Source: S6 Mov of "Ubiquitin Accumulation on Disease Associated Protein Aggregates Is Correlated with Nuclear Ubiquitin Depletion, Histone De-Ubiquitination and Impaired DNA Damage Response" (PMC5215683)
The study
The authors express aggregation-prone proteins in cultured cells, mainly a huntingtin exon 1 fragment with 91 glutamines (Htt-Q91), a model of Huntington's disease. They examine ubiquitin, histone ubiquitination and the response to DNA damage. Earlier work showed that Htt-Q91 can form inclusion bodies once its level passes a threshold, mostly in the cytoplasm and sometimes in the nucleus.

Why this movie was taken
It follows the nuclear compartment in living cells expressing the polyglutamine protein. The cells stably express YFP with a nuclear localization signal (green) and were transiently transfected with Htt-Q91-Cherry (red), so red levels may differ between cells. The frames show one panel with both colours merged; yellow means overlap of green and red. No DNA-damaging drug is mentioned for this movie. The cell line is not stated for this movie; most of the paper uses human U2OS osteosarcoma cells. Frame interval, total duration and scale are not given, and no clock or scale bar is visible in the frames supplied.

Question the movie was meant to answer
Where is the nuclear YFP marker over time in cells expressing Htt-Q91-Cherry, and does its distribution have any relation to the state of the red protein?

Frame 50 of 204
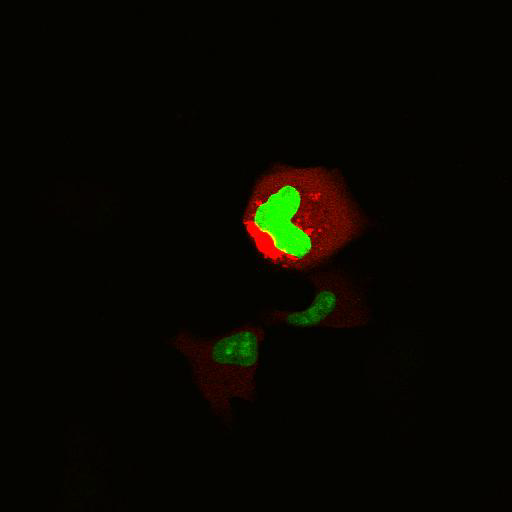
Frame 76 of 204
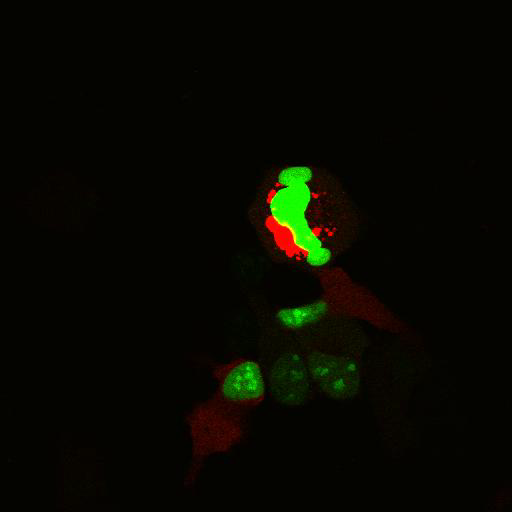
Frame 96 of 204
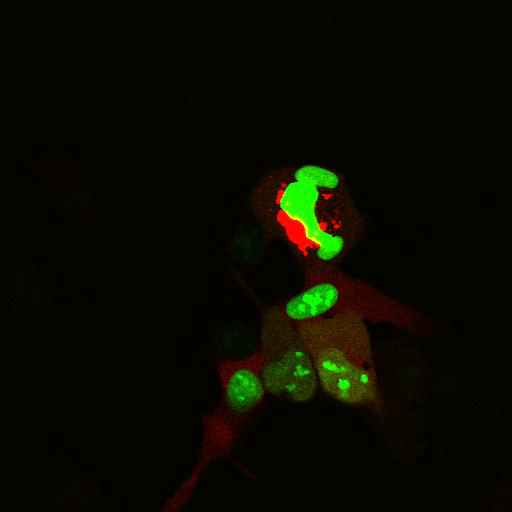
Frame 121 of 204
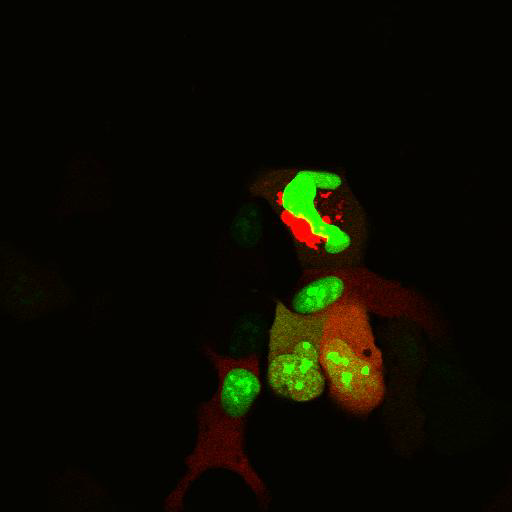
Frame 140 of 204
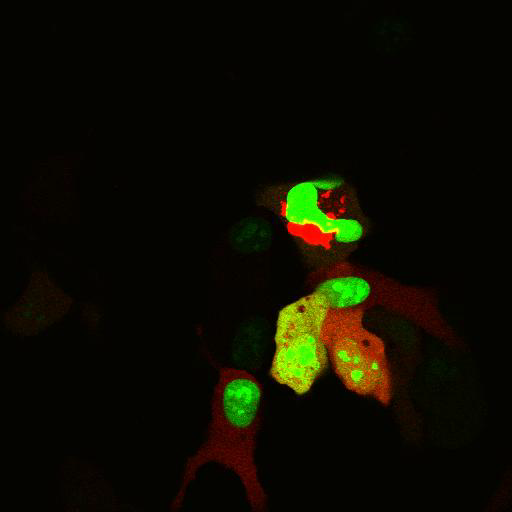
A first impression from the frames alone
Long lag between inclusion formation and herniation, and the loss of nuclear YFP confinement. Seen: soluble Htt-Q91 collapses around frames 49-53 and YFP-filled hernias appear by about frame 59, yet cytoplasmic YFP becomes clear only around frames 140-155 and strong by 178-204, with residual Cherry low. Inference: the inclusion does not open the nucleus at once. A slow intermediate such as lamina fatigue, exhaustion of import factors, pore decay or repeated small ruptures probably lies between. The gradual rise and late plateau fit a changed import/leak balance better than one large rupture.

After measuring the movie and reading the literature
Nucleus bulges quickly after clumping but leaks late
In the one cell that formed a huntingtin clump, the nucleus bulged within a few frames, yet clear leakage of its nuclear marker was detected only about 50 frames later and then accelerated; one of three measured neighbours without a visible clump also lost its marker, so the clump is not shown to be the cause.

The reader saw that soluble huntingtin collapses long before nuclear YFP is obvious in the cytoplasm. That is correct in the one inclusion-forming cell filmed with this reporter (1 of 1), and it matters because the paper says the two coincide. What causes the delay is untested: no import, rupture, lamina or death marker was imaged.

In this cell, diffuse Cherry falls from near-saturation to about a tenth between frames 48 and 53. Green hernias emerge at once, the lower at 51-52 and the upper at 53-55. The cytoplasm stays at 6-7 grey levels until about frame 90, is reliably above baseline from 101, and reaches 18 at 140, 51 at 180 and the low 90s near 195-200. An accelerating exponential fits far better than a step, line or saturating curve. The 'late plateau' is only the last ten frames, and confinement is reduced, not lost: the saturated nucleus is still over about 2.5 times brighter.

Some measurements go the other way. The exponential alone extrapolates to onset at frame 54, so the lag is one of detectability. Green steps by 2-3 levels at collapse, while the mask changes, so a small prompt leak is possible. Red in the same pixels also rises before 160, and total YFP rises. Still, the cytoplasm-to-bleb ratio rises about threefold over frames 60-160, and after 160 red is flat while YFP rises over threefold. The late leak is very probably real.

A large lasting rupture at inclusion formation does not fit. A shifting import/leak balance does, but brief ruptures at an unknown frame interval could be missed. The reader's own refutation test is partly met: of three measured neighbours without a visible inclusion, one falls from N/C about 3.6 to 1.3 by frame 136 and then vacuolates and shrinks, one low expresser stays confined, and one is ambiguous. Late leak may therefore mark an overloaded, declining cell; that is inference. In favour of an inclusion effect is the paper's fixed-cell count, 50% against 10%.

The two other movies opened lack this reporter. In S5, 53BP1 loses some nuclear contrast within a few frames, so timing may vary by cell or protein.

The paper reports leakage but, in the passages read, no lag. Korsten and colleagues showed that cytosolic polyQ aggregates cause blebbing more often than rupture, and blebs usually precede rupture. What remains is a correction to one movie and one measured time course: a new case of a known kind, n = 1.

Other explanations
1. Inclusion-specific slow intermediate (lamina fatigue, import-factor sequestration), about 22%. For: order of events in 1 cell, and the paper's fixed-cell count of about 50% disrupted nuclei with inclusions against about 10% with soluble Q91. Against: 1 of 3 inclusion-free neighbours leaks more completely. Untested: lamina and import markers.
2. Repeated small or incompletely repaired ruptures at blebs, about 18%. For: in NLS-GFP work blebs usually come first and then rupture repeatedly, with about 10% never rupturing. Against: no jumps or re-import dips. Untested: the frame interval is unknown, so fast rupture and repair could be missed.
3. YFP synthesis, focus, shrinkage or display accounts for the rise, about 8%. For: nucleus saturated; bleb green rises about 30%; red rises about 2.5-fold before 160. Against: cytoplasm/bleb ratio rises about 3-fold, red is flat after 160, area is stable, a low-red neighbour's cytoplasm stays dark.
4. One large lasting rupture at inclusion formation, the caption's reading, about 2%. For: a 2-3 grey-level green step at frames 49-51. Against: the flat, low cytoplasm at 50-90.

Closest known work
Nearest: PMC11329780 (Korsten 2024, opened by passage): U2OS RFP-NLS with polyQ74. Same: polyQ cells, NLS reporter, blebs preceding leak (41.9% of ruptures in nuclear-aggregate cells); cytosolic aggregates bleb in 24% of cells but rupture in only 7.7%, so herniation without immediate leak is already in print. They also allow for altered shuttling. Differs: leaks are rapid and mainly with nuclear aggregates, in 8 h movies; no delayed exponential leak in the passages read. Their viability control (most unhealed ruptures kept mitochondrial potential) speaks against cell death as a general cause, though in cells with nuclear aggregates.
PMC13761373 (opened by passage): NLS-GFP blebs generally precede rupture, are long-lived, and about 10% never rupture. No polyQ.
PMC6316434 (review, opened by passage): pore and transport defects as an HD mechanism, citing Grima 2017 and Gasset-Rosa 2017 (neither opened).
PMC2593798 (abstract only): perinuclear huntingtin aggregates focally distort the lamin B1 envelope.
Left as new: one measured time course, with prompt herniation and delayed accelerating YFP leak in 1 cell, and the correction of 'coincides'.

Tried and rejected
A first cytoplasm mask used a window that was too narrow and gave a false fall after frame 167; rebuilt with overlays. A true N/C ratio for the inclusion cell was abandoned because the nucleus is saturated; the bleb was used instead, itself unusable after about 165. A dated rupture was sought as a jump or dip and not found; the same plots show the Cherry collapse clearly. S5 53BP1 N/C in fixed boxes falls from 2.18 to about 1.6-1.7 in four frames around collapse, but later values (1.8-2.8) are unreliable because the cell moves, and red bleed-through before collapse was not excluded. The orange neighbour's late nuclear fall (N/C about 3 to 1.2) was not counted as leak because its nucleus drifts from the box or focus; if real it would count against an inclusion-specific cause. The elongated neighbour was measured for nuclear signal only.

